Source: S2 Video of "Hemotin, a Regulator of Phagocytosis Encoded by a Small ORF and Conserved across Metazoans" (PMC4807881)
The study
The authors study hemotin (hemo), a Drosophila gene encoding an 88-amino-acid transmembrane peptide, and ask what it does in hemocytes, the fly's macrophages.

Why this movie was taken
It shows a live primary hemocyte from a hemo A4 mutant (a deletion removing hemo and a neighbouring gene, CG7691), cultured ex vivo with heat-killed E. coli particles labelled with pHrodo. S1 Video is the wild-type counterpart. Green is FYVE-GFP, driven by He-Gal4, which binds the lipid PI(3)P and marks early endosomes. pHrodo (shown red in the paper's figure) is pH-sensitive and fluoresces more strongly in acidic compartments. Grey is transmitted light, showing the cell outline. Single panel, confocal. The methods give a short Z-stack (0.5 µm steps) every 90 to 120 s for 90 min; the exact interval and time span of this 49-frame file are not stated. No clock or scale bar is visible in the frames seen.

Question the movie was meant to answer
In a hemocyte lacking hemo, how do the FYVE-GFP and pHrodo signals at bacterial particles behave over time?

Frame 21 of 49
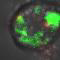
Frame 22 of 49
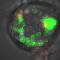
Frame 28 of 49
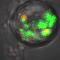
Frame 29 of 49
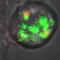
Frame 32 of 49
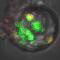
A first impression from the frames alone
An acidified body loses most FYVE-GFP, regains it to a higher level, and keeps it to the end. Frames: FYVE-GFP overlaps pHrodo at about 20-22, is weak there at 24-25, abuts it at 27-29, then fills the same rounded body from 31 to 49 while pHrodo persists. Known: PI(3)P normally leaves phagosomes as they mature, and C. elegans phagosomes can show two waves. Inference: the defect may be less a failure to remove PI(3)P the first time than a failure to prevent or end a second loading. That would place Hemotin's action after the initial handover. An endosome settling tightly over the phagosome remains possible.

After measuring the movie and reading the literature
Green endosome signal dips, then returns, at bacterium
In one fly immune cell lacking the hemotin gene, the early-endosome signal at one of two tracked acidified bacterial particles drops for about three frames and then returns more strongly until the end, but a single-plane movie cannot tell whether that particle's own membrane was loaded twice or a neighbouring endosome moved out of view and came back.

The test that would settle this, a Z-stack with a membrane marker, cannot be run on this single-plane file, so the cause of the dip stays undecided.

A phagosome normally carries PI(3)P early and loses it as it acidifies. The first reader proposed that here one acidified body loses PI(3)P and is then loaded again. The intensity sequence is real in 1 of 2 tracked bodies in 1 mutant cell. FYVE-GFP at body 1 reads 59-87 in frames 20-23, 20, 7 and 14 in 24-26, about 100 by 30-31, and 133-164 from 34 to 49, while pHrodo persists. Compression dims such a signal but does not abolish it in simulation; at the luminance spot the minimum is 17.

Body 2 dips in the same frames (172, then 42-48, then 141) but ends with no FYVE and little pHrodo. The lasting second phase is therefore not general even within this cell. The shared timing suggests rearrangement of the cell or imaged plane, and body 2 visibly parts from and rejoins a green blob.

At body 1 the early green lies 1.4-5 pixels from the red and becomes concentric only later. Fig 3B, probably the same cell, shows the particle beside a FYVE lobe at 6 min and inside FYVE from 11 to 44 min. This favours an endosome that lies against the particle and then envelops or fuses with it. One measurement went against the simplest form of that idea: the lobe itself vanishes during the dip, local green falling from 9.0% to 1.6% of frame green while local red is unchanged. Either the lobe moved in depth relative to the particle, or PI(3)P was truly lost. I put the first at about 50% and true reloading at about 20%.

In the one wild-type movie, 1 of 8 tracks regains more green than it lost, as it lies in a FYVE-rich region, and keeps a raised reading to the end, though its identity is uncertain at frames 55-60. The pattern cannot be called specific to the mutant.

What is secure is already published: long-lasting FYVE on weakly acidified particles, 46 versus 20 min, n = 11. The paper scored presence in one plane, plots no FYVE intensity trace, and our keyword check found no mention of waves. Two PI(3)P waves are known from worm phagosomes, where the second is normal and weaker. What remains new is a three-frame dip in one particle with an undecided cause.

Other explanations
(a) True loss and second loading of PI(3)P on one phagosome, about 20%. For: local green falls 86% while local red is constant; two waves are known in worm phagosomes. Against: off-centre green, synchronous dip in body 2, one particle, three frames, a possible wild-type case.
(b) Uptake still in progress in frames 20-26, with the first overlap coming from endosomes beneath and a single loading from about frame 27, about 15%. For: red first appears at frame 20 as an outward cap; Fig 3B t0 shows a particle outside the left edge. Against: the body looks inside the outline by frame 21.
(c) Compression or colour display as main cause, about 7%. For: block-edge red in frames 24-25. Against: simulation.
(d) A different particle before and after the dip, about 5%. Against: position steps of 1-3 px.
(e) Other, about 3%.

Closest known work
PMC4807881 (source, opened): same lasting FYVE on hemo A4 particles, presented as one prolonged phase. Left over: the short dip, in one particle.
PMC3260314 (opened by passage): worm apoptotic-cell phagosomes normally show two PI(3)P waves, the first 10-15 min and the second weaker, about 10 min later, lasting until digestion; partial loss of mtm-1 gives higher, persistent PI(3)P. Differs: worm, apoptotic cargo, resolved phagosome surface. PIKI-1 (class II) acts in the first wave and VPS-34 later, which does not favour PI3K68D driving a second wave (inference).
Search summaries only: PMC3260311 (commentary), PMC4004979 (Rab20 prolongs PI3P in macrophages), PMC3972680 (fly hemocyte phagosomes, Rab7 and Lamp1).

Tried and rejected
Purely sideways separation of a still-bright lobe: disfavoured, since green within 7 px also collapses. This went against my first reading and I lowered its probability. Compression as sole cause: unlikely. Whole-cell dimming: frame green falls only about 20% from frame 21 to 25. Whole-particle defocus: local red is constant. A focus jump: not demonstrated. Mutant-wide persistence: body 2 loses FYVE by frame 42. Exact registration to Fig 3B: not possible, visual only. Wild-type tracks: 8 of at least 8 frames each, at least one identity swap; t8 starts too faint to score. No duplicate frames.

